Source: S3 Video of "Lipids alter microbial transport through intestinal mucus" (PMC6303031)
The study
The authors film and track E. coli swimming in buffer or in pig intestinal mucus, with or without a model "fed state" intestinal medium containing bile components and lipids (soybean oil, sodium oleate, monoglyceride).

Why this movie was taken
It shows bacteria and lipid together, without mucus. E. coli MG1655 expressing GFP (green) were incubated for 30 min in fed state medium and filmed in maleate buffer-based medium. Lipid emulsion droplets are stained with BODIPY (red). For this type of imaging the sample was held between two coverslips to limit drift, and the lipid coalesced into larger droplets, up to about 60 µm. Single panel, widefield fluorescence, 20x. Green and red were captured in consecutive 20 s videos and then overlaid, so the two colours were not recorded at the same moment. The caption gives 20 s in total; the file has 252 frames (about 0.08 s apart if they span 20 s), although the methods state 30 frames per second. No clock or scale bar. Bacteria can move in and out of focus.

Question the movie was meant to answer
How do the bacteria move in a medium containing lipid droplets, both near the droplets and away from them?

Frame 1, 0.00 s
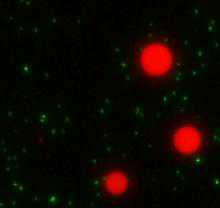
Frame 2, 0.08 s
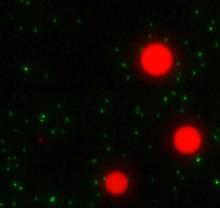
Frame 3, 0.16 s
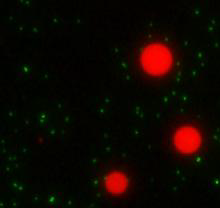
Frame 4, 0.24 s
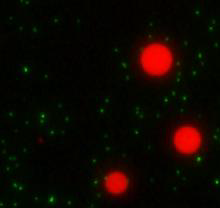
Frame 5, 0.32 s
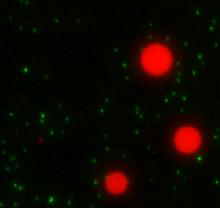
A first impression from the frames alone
A cell holds still for about 14 s in open liquid, then starts to move. Seen: one dim cell of this group keeps the same position, within about 1 µm, from 0 to about 14.3 s while its two neighbours leave and others pass. It then moves about 15 µm by 20 s, at roughly 2-3 µm/s. The notes missed it. It serves as an internal control: stillness also occurs far from oil, so the motionless cell beside the largest droplet need not be held by lipid. Inference: reversible attachment to a coverslip, ended by a motor-driven or flow-driven release. Its motion after release runs roughly against the drift of the small lipid drop, which favours swimming. However, a neighbour about 17 µm away shifts the same way at about 17-19 s, so a local flow pulse is possible.

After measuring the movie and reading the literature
A bacterium sits still, then moves off
One bacterium in the liquid between oil droplets stays fixed for about 14 seconds and then drifts or swims slowly away, most likely because it was briefly stuck to the cover glass and came loose, which is ordinary behaviour for bacteria near a surface.

The observation is real but rests on one cell of 86 tracked. The dim middle cell of three can be followed without a gap from frame 2 to 252. It holds its spot until about frame 178, never more than 0.94 pixel from its start, while both neighbours leave and others pass. The kymograph shows one continuous line, so cells did not take turns, and the image block is not frozen. At 14.1-14.3 s, on the assumed 20 s clock, it starts to move and ends about 7.3 pixels away.

The distances need correcting. Fig 4A shows the same field with a scale bar, giving about 1.25 µm per pixel. The cell moves about 9 µm at about 1.5 µm/s, rather than 15 µm at 2-3 µm/s. Visible oil is about 50 µm away.

What is seen is that the cell was held: free diffusion would have spread it far more. What held it is untested. A coverslip is likeliest, since the sample lay between two, but depth was not recorded, and unseen lipid or debris remains possible.

The later movement exceeds assumed diffusion. I first judged its cause undecided, but a null test changes the weight. After frame 205 its three nearest cells move almost exactly the same way (mean cosine 0.99), matched in 0 of 261 comparisons. That favours local flow. Against this, no alignment exists in the first two seconds after release, alignment weakens with five neighbours, and cells within 60 pixels do not agree overall. The reader's preference for swimming is not supported; its argument from the red drop fails, because red was filmed separately.

The useful part is a caution. Stillness occurs far from visible oil, so it does not by itself show that oil holds a cell. The only other comparably still cell, beside the largest droplet, creeps about 2 pixels and does not leave. In mucus (S5) 23 of 80 tracks are still and one may stop and go. S1 and S2 could not be tested.

The authors' own S4 tracks include the stop and the release, without comment. They suggest that lipid prevents sticking to glass, and their speed plot, which loses its slow peak in fed state medium, agrees. One cell cannot overturn that. Stopping and take-off are described for Salmonella, and transient adhesion near glass is cited for E. coli. This is a correct sighting of ordinary behaviour.

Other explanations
1. Carried by local flow after release (about 60%). FOR: frames 205-248, its three nearest cells move the same way (mean cos 0.99; 0 of 261 other cell-windows match or exceed it); frames 179-248, 0.99 (0 of 222). Nearest cell: cos 1.00, 0.97, 0.90 in successive windows from frame 191. AGAINST: at onset, frames 179-205, the three nearest give -0.07 (null matches or exceeds it in 55%); with five neighbours 0.38-0.42 (null 14-15%). Mean cos within 60 px is -0.14, and pair alignment over the movie is only 0.06 at 15-30 px. The neighbour number was chosen after seeing the data.
2. Slow swimming or crawling (about 30%). FOR: no shared motion at onset. AGAINST: item 1; slow (about 1.5 µm/s); its net shift of about 7 px is below the median of 10.4 px in 46 tracks. Path is fairly straight (6.55 of 8.26 px), which fits both.
3. Nudged by a neighbour (about 10%). Track 23 is about 8-11 px away then, closest (7.2 px) only at frame 198, after onset at 178-180; no contact seen.
These three concern the movement. For the holding: unseen lipid, film or debris (about 20%), not testable; a non-adhesive cause (about 10%).
4. Several cells in turn: rejected. 5. Frozen compression or stage drift: rejected. Drift of the small red drop cannot decide between flow and swimming, since red was a separate take.

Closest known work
Nearest opened: PMC3406100. Salmonella near surfaces of cells and glass show 'stopping' (from 0.3 s to the end of the movie) and 'take off'; initial stops did not need type 1 fimbriae or the type III system. Same: a stop at one spot, then leaving. Differs: species, mostly on host cells, no lipid, swimming at about 30 µm/s.
PMC8755817 (opened): E. coli near surfaces; cites short 'transient adhesion events' of O157:H7 near glass (Ipina et al., not opened). Same kind of event; strain and medium differ.
PMC5491521 (opened): bacteria on glass jiggle by tens of nm on many tethers and whole-cell release is argued to be rare. Same: tight confinement. Differs: no release, no lipid; this speaks somewhat against easy release.
PMC12442700 (opened): time E. coli spend swimming near surfaces; not immobile cells.
Left as new: only one example in lipid- and bile-rich medium.

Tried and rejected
Field-wide drift as the cause of release: no common motion in the field median or pairs. Frozen blocks and identity swaps: rejected. Neighbour contact as trigger: timing does not fit. Still-cell counts in S1/S2: abandoned, drawn tracks are counted. Alignment with neighbours against a null: strong after frame 205, absent at onset. One script failed and was rerun.

